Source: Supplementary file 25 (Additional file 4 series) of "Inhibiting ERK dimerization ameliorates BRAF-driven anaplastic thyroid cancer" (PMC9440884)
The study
The authors treat four human anaplastic thyroid carcinoma lines, two BRAF-mutant (8505c, OCUT2) and two RAS-mutant (CAL62, HTH83), with DEL-22379, described as an ERK dimerization inhibitor, or with the MEK inhibitor U0126, and test cell behaviour in culture and tumours in mice.

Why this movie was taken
It belongs to the scratch wound-healing assay, with one video per line and condition (DMSO vehicle, 1 or 2.5 µM DEL-22379, 10 µM U0126). The file has no label; file order suggests HTH83 (H-RAS mutant) with U0126, but line and treatment are unsure. A confluent monolayer was treated with mitomycin C for 2 h to halt proliferation, scratched, washed, and filmed in medium with 10% serum. Single panel, greyscale transmitted light, no fluorescent marker. The paper gives 20–24 h of recording; there are 25 frames, but the interval is not stated. No clock or scale bar.

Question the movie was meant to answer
How do the cells at the wound edges behave under this condition, and does the cell-free area change over time?

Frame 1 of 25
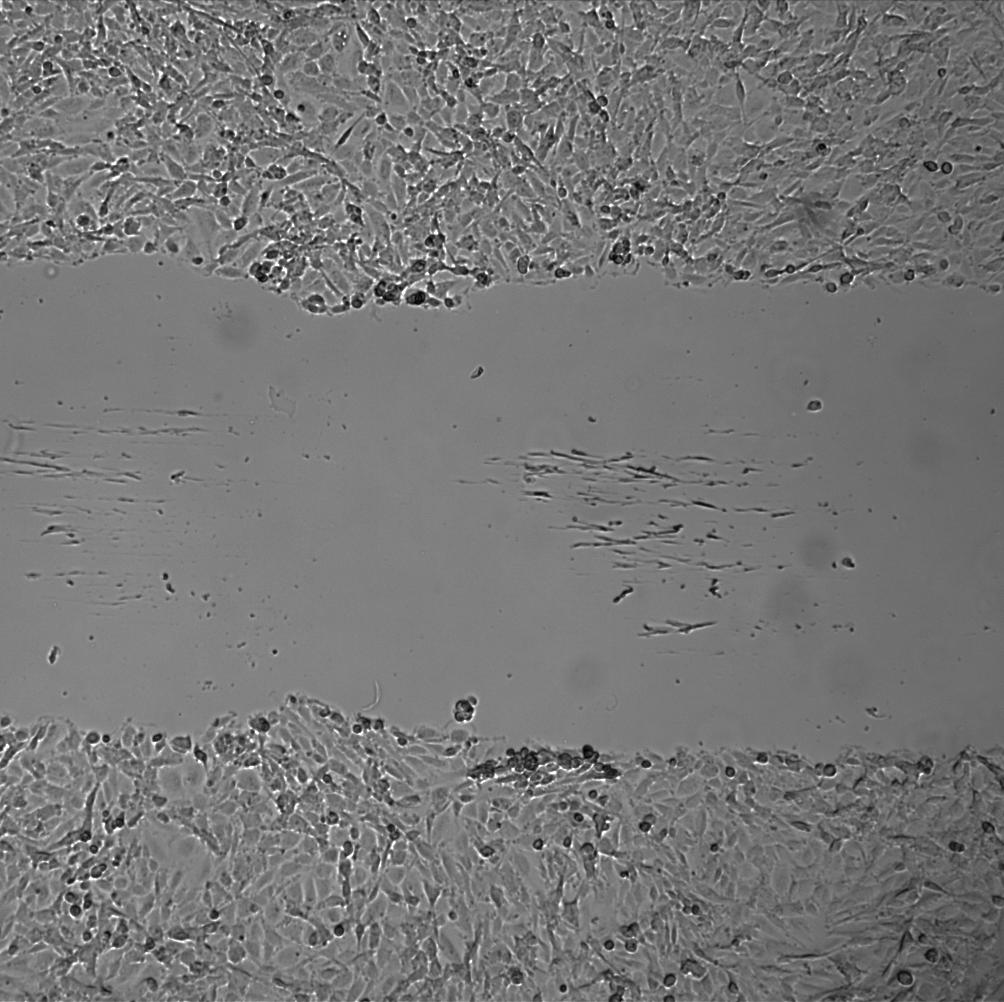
Two sheets of thyroid carcinoma cells face each other across a fresh wound, which spans a little under half the height of the field. The cells are a mix of spindle-shaped and polygonal, tightly packed but irregularly arranged, which fits the poorly differentiated, partly mesenchymal character of anaplastic carcinoma. In other monolayers, losing neighbours frees edge cells to polarise: Rac and Arp2/3 drive actin into lamellipodia, new integrin adhesions grip the substrate, and myosin pulls the cell body forward. ERK supports this by promoting adhesion turnover and protrusion, and mutant RAS would keep that pathway active through RAF and MEK. If this is the U0126 condition, as file order suggests, MEK is blocked and the movie tests how much movement persists in serum. Because mitomycin C cross-links DNA and halts division, any closure should mostly reflect migration and spreading.

At this point the sheet appears freshly injured and barely responding. Both margins are fairly blunt, with few broad lamellipodia, and rounded cells are heaped along them, probably peeled back by the scratch and damaged or dying. The streaks in the gap run along the scratch, so they are probably torn cell remnants or scored plastic rather than migrating cells.

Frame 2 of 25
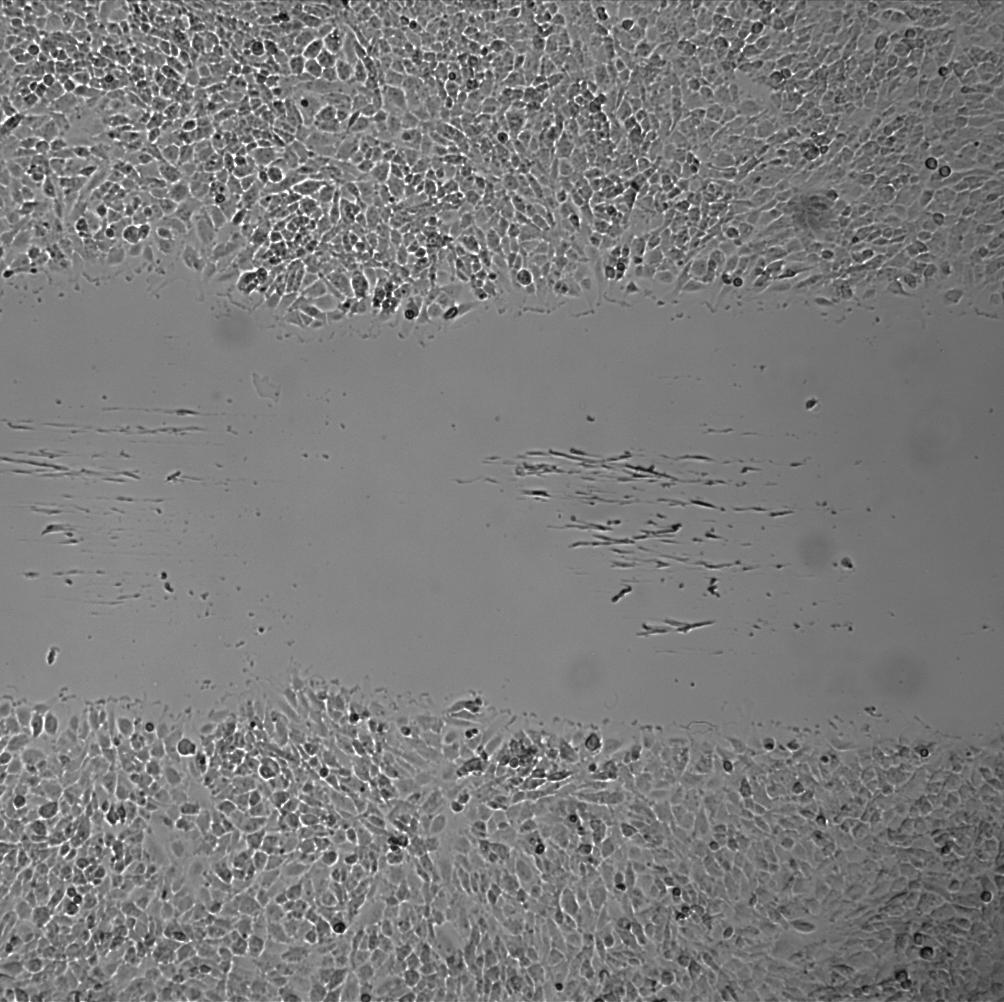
The edge cells have begun responding to free space, spreading thin lamellae from both margins. A pale, nearly transparent zone now extends beyond the cell bodies, fringed with short dark arcs and specks that are probably ruffling membrane and perhaps debris at the leading edge. In other wounded sheets such lamellae come from Rac and Arp2/3-driven actin growth. The gap has narrowed by roughly a tenth, from both sides, mainly by spreading, as most edge cell bodies remain close to where they were.

Many rounded cells at the margins are gone or flattened, so the first note probably overcounted dying cells: some were likely detached by the scratch and reattached, though others may have washed away. Behind the front, spindle cells look more polygonal and cobblestone-like, perhaps from recovery after wounding and handling, with some help from focus. The same change happens between the same two frames in the three preceding videos, which look like the same line, so an effect of one particular drug is unlikely. The streaks stay fixed, supporting inert remnants or scored plastic. If this is U0126, early spreading persists despite MEK inhibition.

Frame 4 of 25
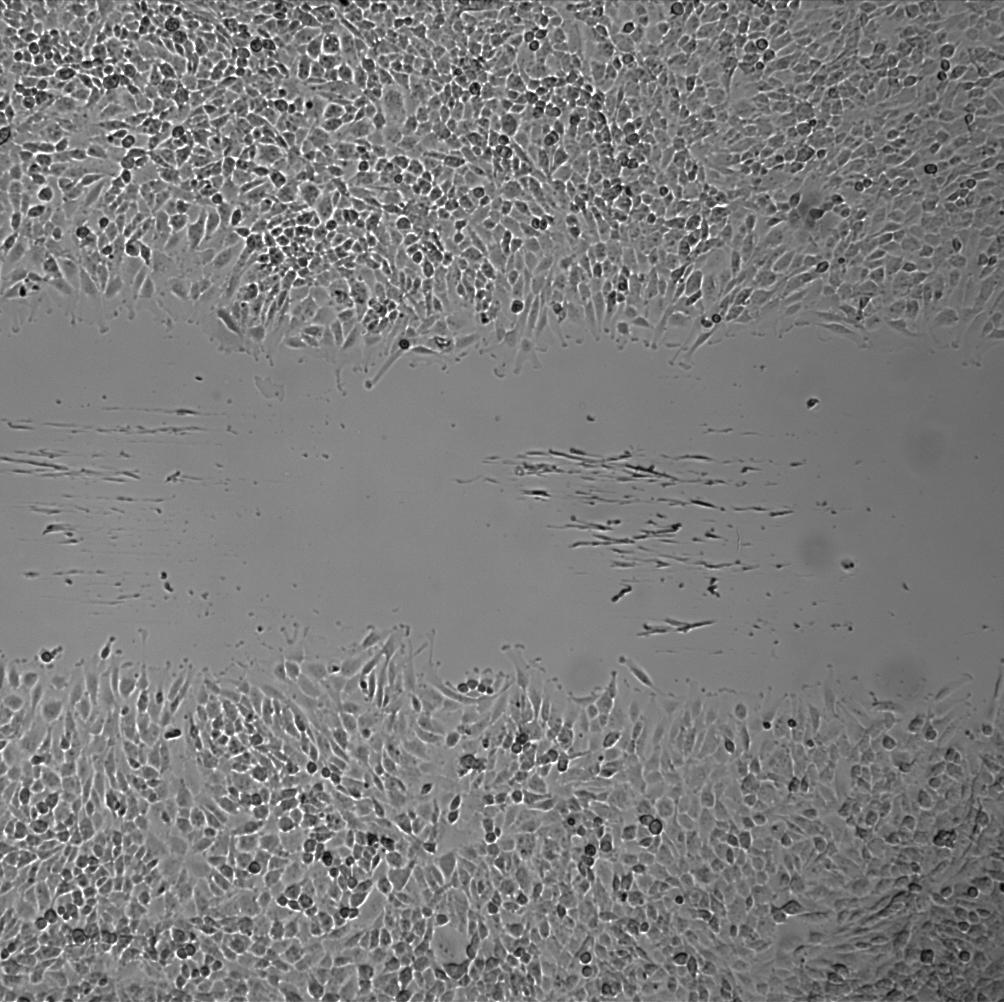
The edge cells have moved from spreading into migration: their bodies now follow their lamellae into the gap, which has lost very roughly a fifth of its width since frame 2, from both sides. Cells several rows deep have stretched toward the wound, so the cobblestone look is fading near the front. In other sheets, such alignment comes from front–rear polarity and pulling between neighbours.

The dark arcs and specks advance with the cells, many now at the ends of thin processes, so most are probably ruffling protrusion tips rather than debris. The front is ragged, and a spindle cell at the lower margin has nearly separated from its neighbours, suggesting loose, mesenchymal-like cohesion.

More rounded cells dot both sheets, including a short row at the lower margin. They could be weakly attached, dying or escaping the mitotic block; no division can be followed here. If this is U0126, MEK inhibition has not prevented early polarised migration.

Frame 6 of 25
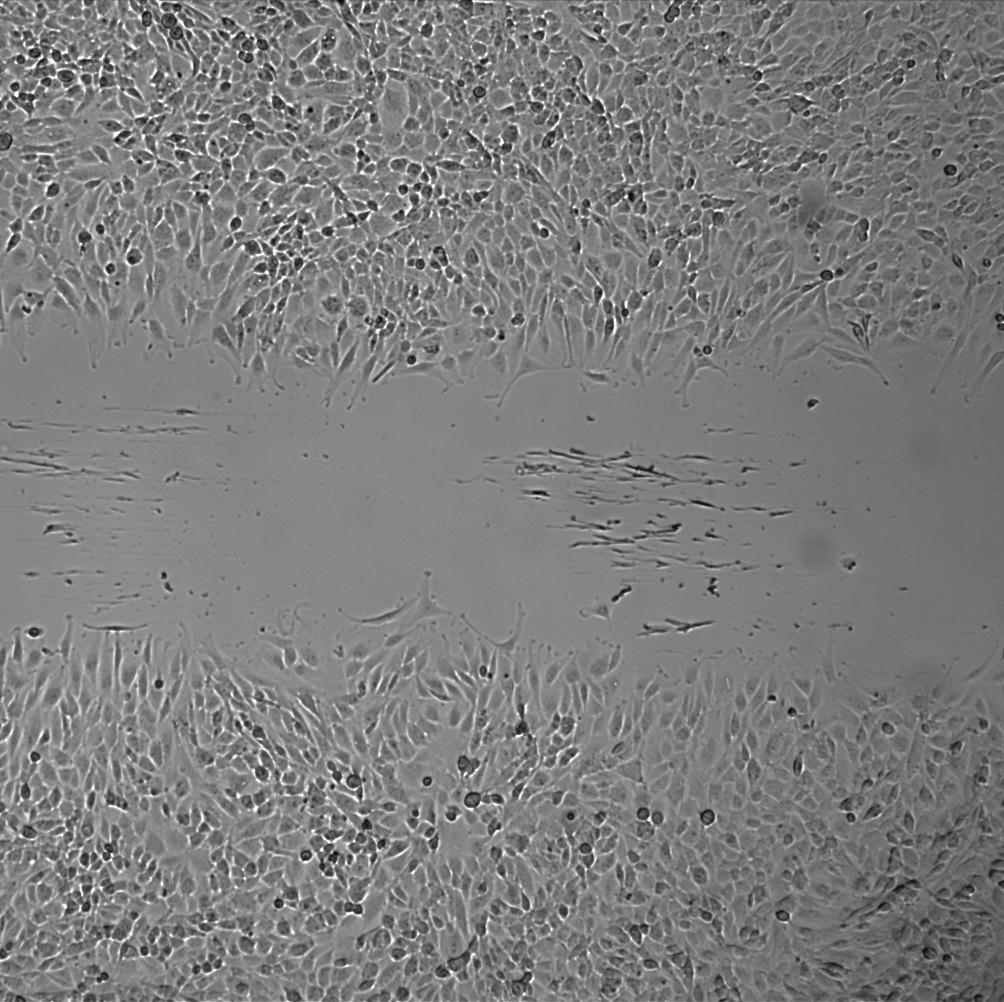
Both sheets keep migrating at a broadly steady pace, taking very roughly another sixth of the gap. Their fronts are loosening, as edge cells now lead on narrow, branched processes more than on a continuous lamella. The spindle cell that had nearly separated from the lower margin has now crawled off alone. It outpaced the sheet behind it and became shorter and more angular, so it needs no pushing from neighbours. Nearby edge cells have stretched out, some along the wound rather than across it, touching others only through thin tails. This fits weak cell–cell adhesion and individually steered traction, probably through Rac-driven protrusion and myosin contraction.

Behind them, elongated cells follow and pack less tightly, so existing cells probably cover the new area by spreading out. The row of rounded cells at the lower margin has mostly disappeared; respreading is plausible, but detachment cannot be excluded. If this is U0126, MEK inhibition still leaves cells able to migrate singly.

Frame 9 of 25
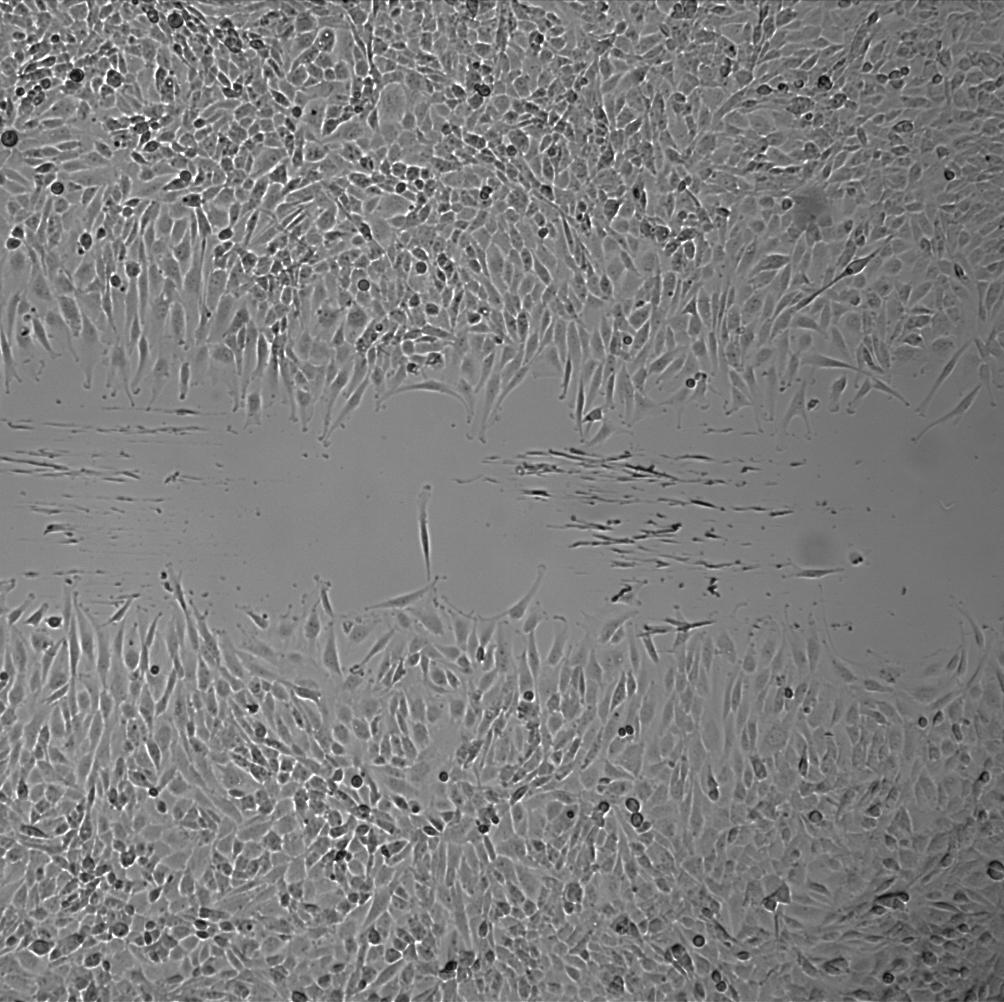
The two fronts keep migrating at a broadly steady pace, closing roughly another quarter of the gap, with cells many rows deep elongating toward the wound. The branched cell leading the lower margin has lost its side arms, extended one long process across the gap and pulled its body after it. It is now a slim spindle barely touching the sheet, as if a single front had won, probably through local Rac activity, with myosin retracting the rest. Another cell has left the same margin farther along and now lies parallel to the wound near the scratch streaks, perhaps guided by scored plastic.

The earlier lone cell has not kept its lead: it stretched along a remnant, then shortened beside it while the sheet caught up. Single cells can therefore move here, but not always persistently. Curved cells bridge hollows between leaders, suggesting tension along the edge.

One rounded cell behind the lower front became a doublet, either division or fragmentation. If this is U0126, MEK inhibition has not halted closure.

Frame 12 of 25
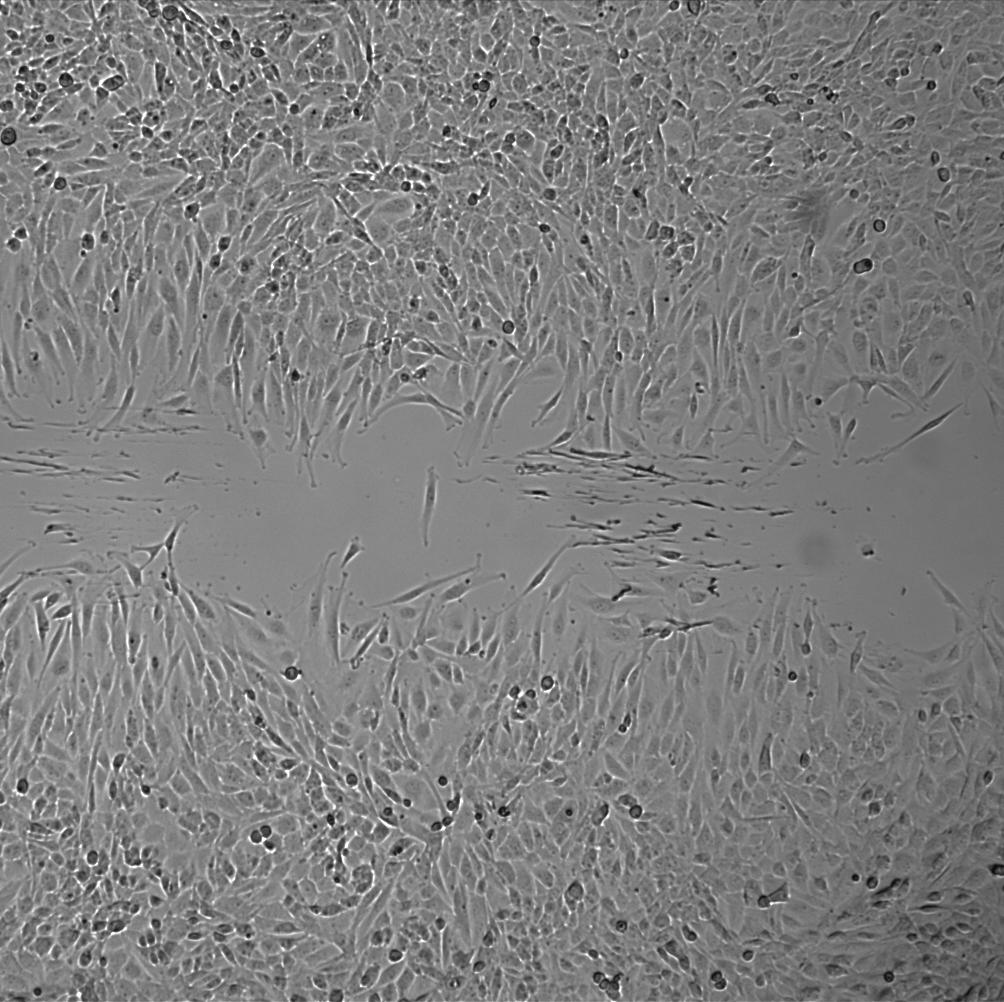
Both sheets keep migrating, taking roughly another fifth to a quarter of the gap, with no clear slowing. The slim lone cell pushed forward, pulled its tail off the sheet and shortened, then stayed nearly in place. Leading protrusion and rear release are thus separate steps, the second probably driven by myosin contraction and adhesion disassembly. A second cell broke from the lower margin nearby and contracted into a compact, angular shape, so edge cohesion remains weak. Upper edge cells reaching the streaks include some lying along them, supporting contact guidance by scored plastic.

Deep in the lower sheet, a large rounded cell with a central dark bar, resembling a metaphase plate, gave way to a close pair of smaller round cells. This is probably division, perhaps by a cell already past S phase when mitomycin C acted, so the earlier assumption of a complete block looks too strong. Such divisions seem sparse and lie well behind the front, so migration still best explains closure. If this is U0126, MEK inhibition has not stopped it.

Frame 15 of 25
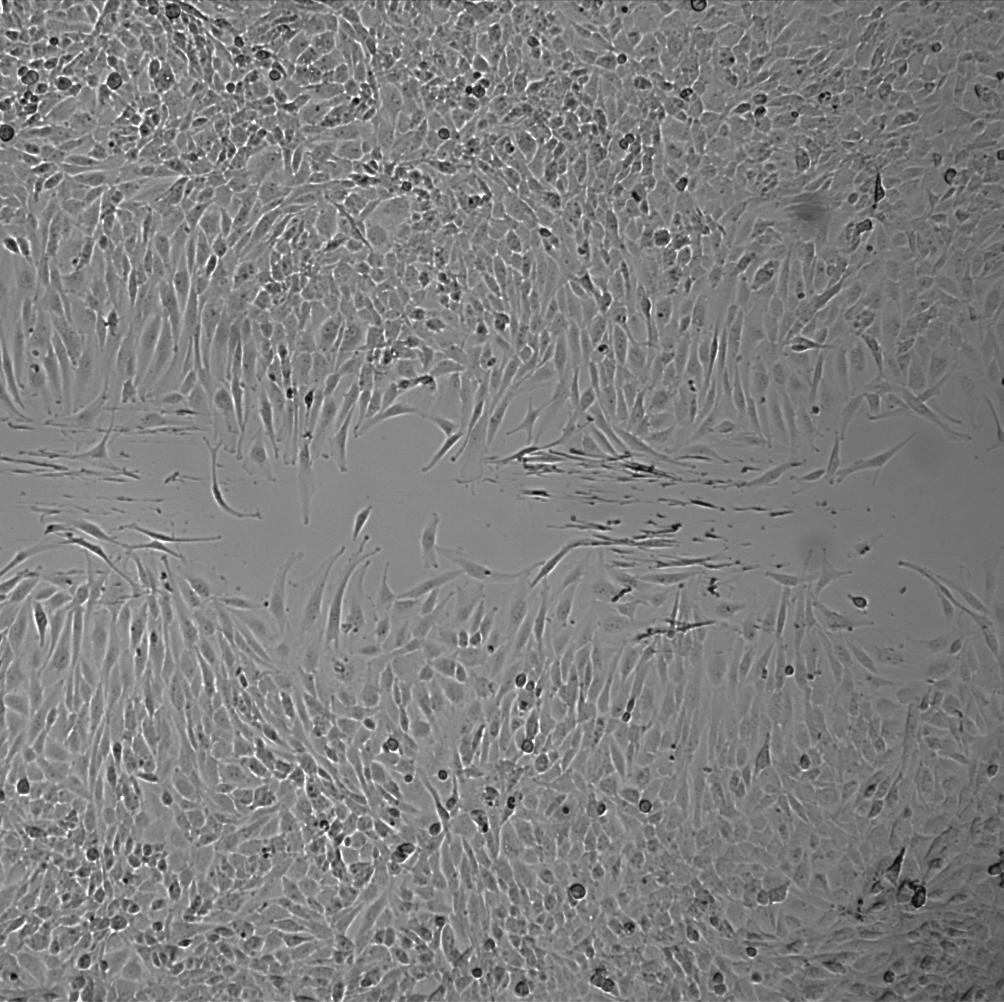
Closure now slows markedly: both fronts keep migrating and remove very roughly another fifth of the remaining gap, but they cover only about half as much ground per frame as in the previous interval. Thin leaders reach forward while many edge cells turn along the wound. Loose cells are now changing course and shape. The slim lone cell reversed, shortening and drifting back to touch a process from the lower sheet, so the earlier "stayed nearly in place" was only a pause; its compact companion kept advancing. This difference suggests each cell sets its own polarity, probably through local Rac activity.

Farther along, the branched leader near the streaks released the lower margin, crawled across as a compact cell and stretched into a curved spindle whose forked tip reaches the upper front. Another lower-edge cell separated, slimmed, then rounded up, which could be mitosis, weakened adhesion or early death.

Lower-edge cells lying along the streaks fit contact guidance, which may divert movement from closure. If this is U0126, MEK inhibition leaves protrusion, detachment and repolarisation working.

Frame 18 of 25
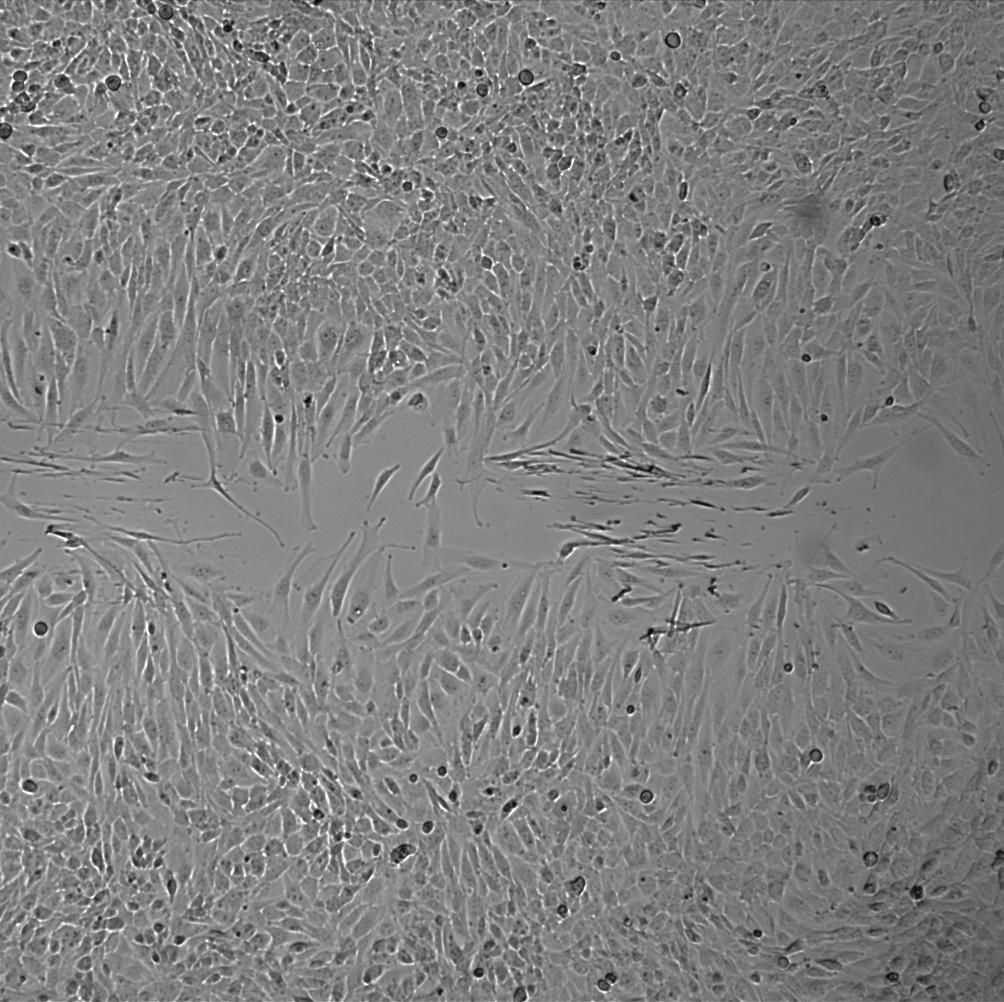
The sheets keep advancing from both sides at the slower pace of the previous interval, taking roughly a quarter of the remaining gap, and single cells do much of the crossing. The slim lone cell changed course again: it keeps a foot against a process from the lower sheet while thinning and stretching toward the upper sheet. Two upper-edge cells have moved out of their margin. One, a straight spindle, hangs just below the margin; the other, small and branched, has slid down past it until its processes meet the tip of the slim cell. Together they almost bridge the wound. The compact companion has gone its own way, crawling deeper into the gap as a free spindle with no link to either sheet. Near the streaks, the curved spindle has branched and sent a long process most of the way to the lower front.

The detached cell that had rounded up respread within a frame into a spindle with no visible sister, so death and division now look unlikely; temporary adhesion loss is probable. Another cell pulled in its tail and bunched up on a streak, consistent with guidance diverting movement sideways. A few rows behind the lower front, a spindle cell drew in its ends and became a smooth sphere, as cells do on entering mitosis.

The slower closure could reflect diversion, scattering or dwindling drive. If this is U0126, MEK inhibition has not prevented repolarisation or readhesion, but the slowing cannot be assigned to it from this video.

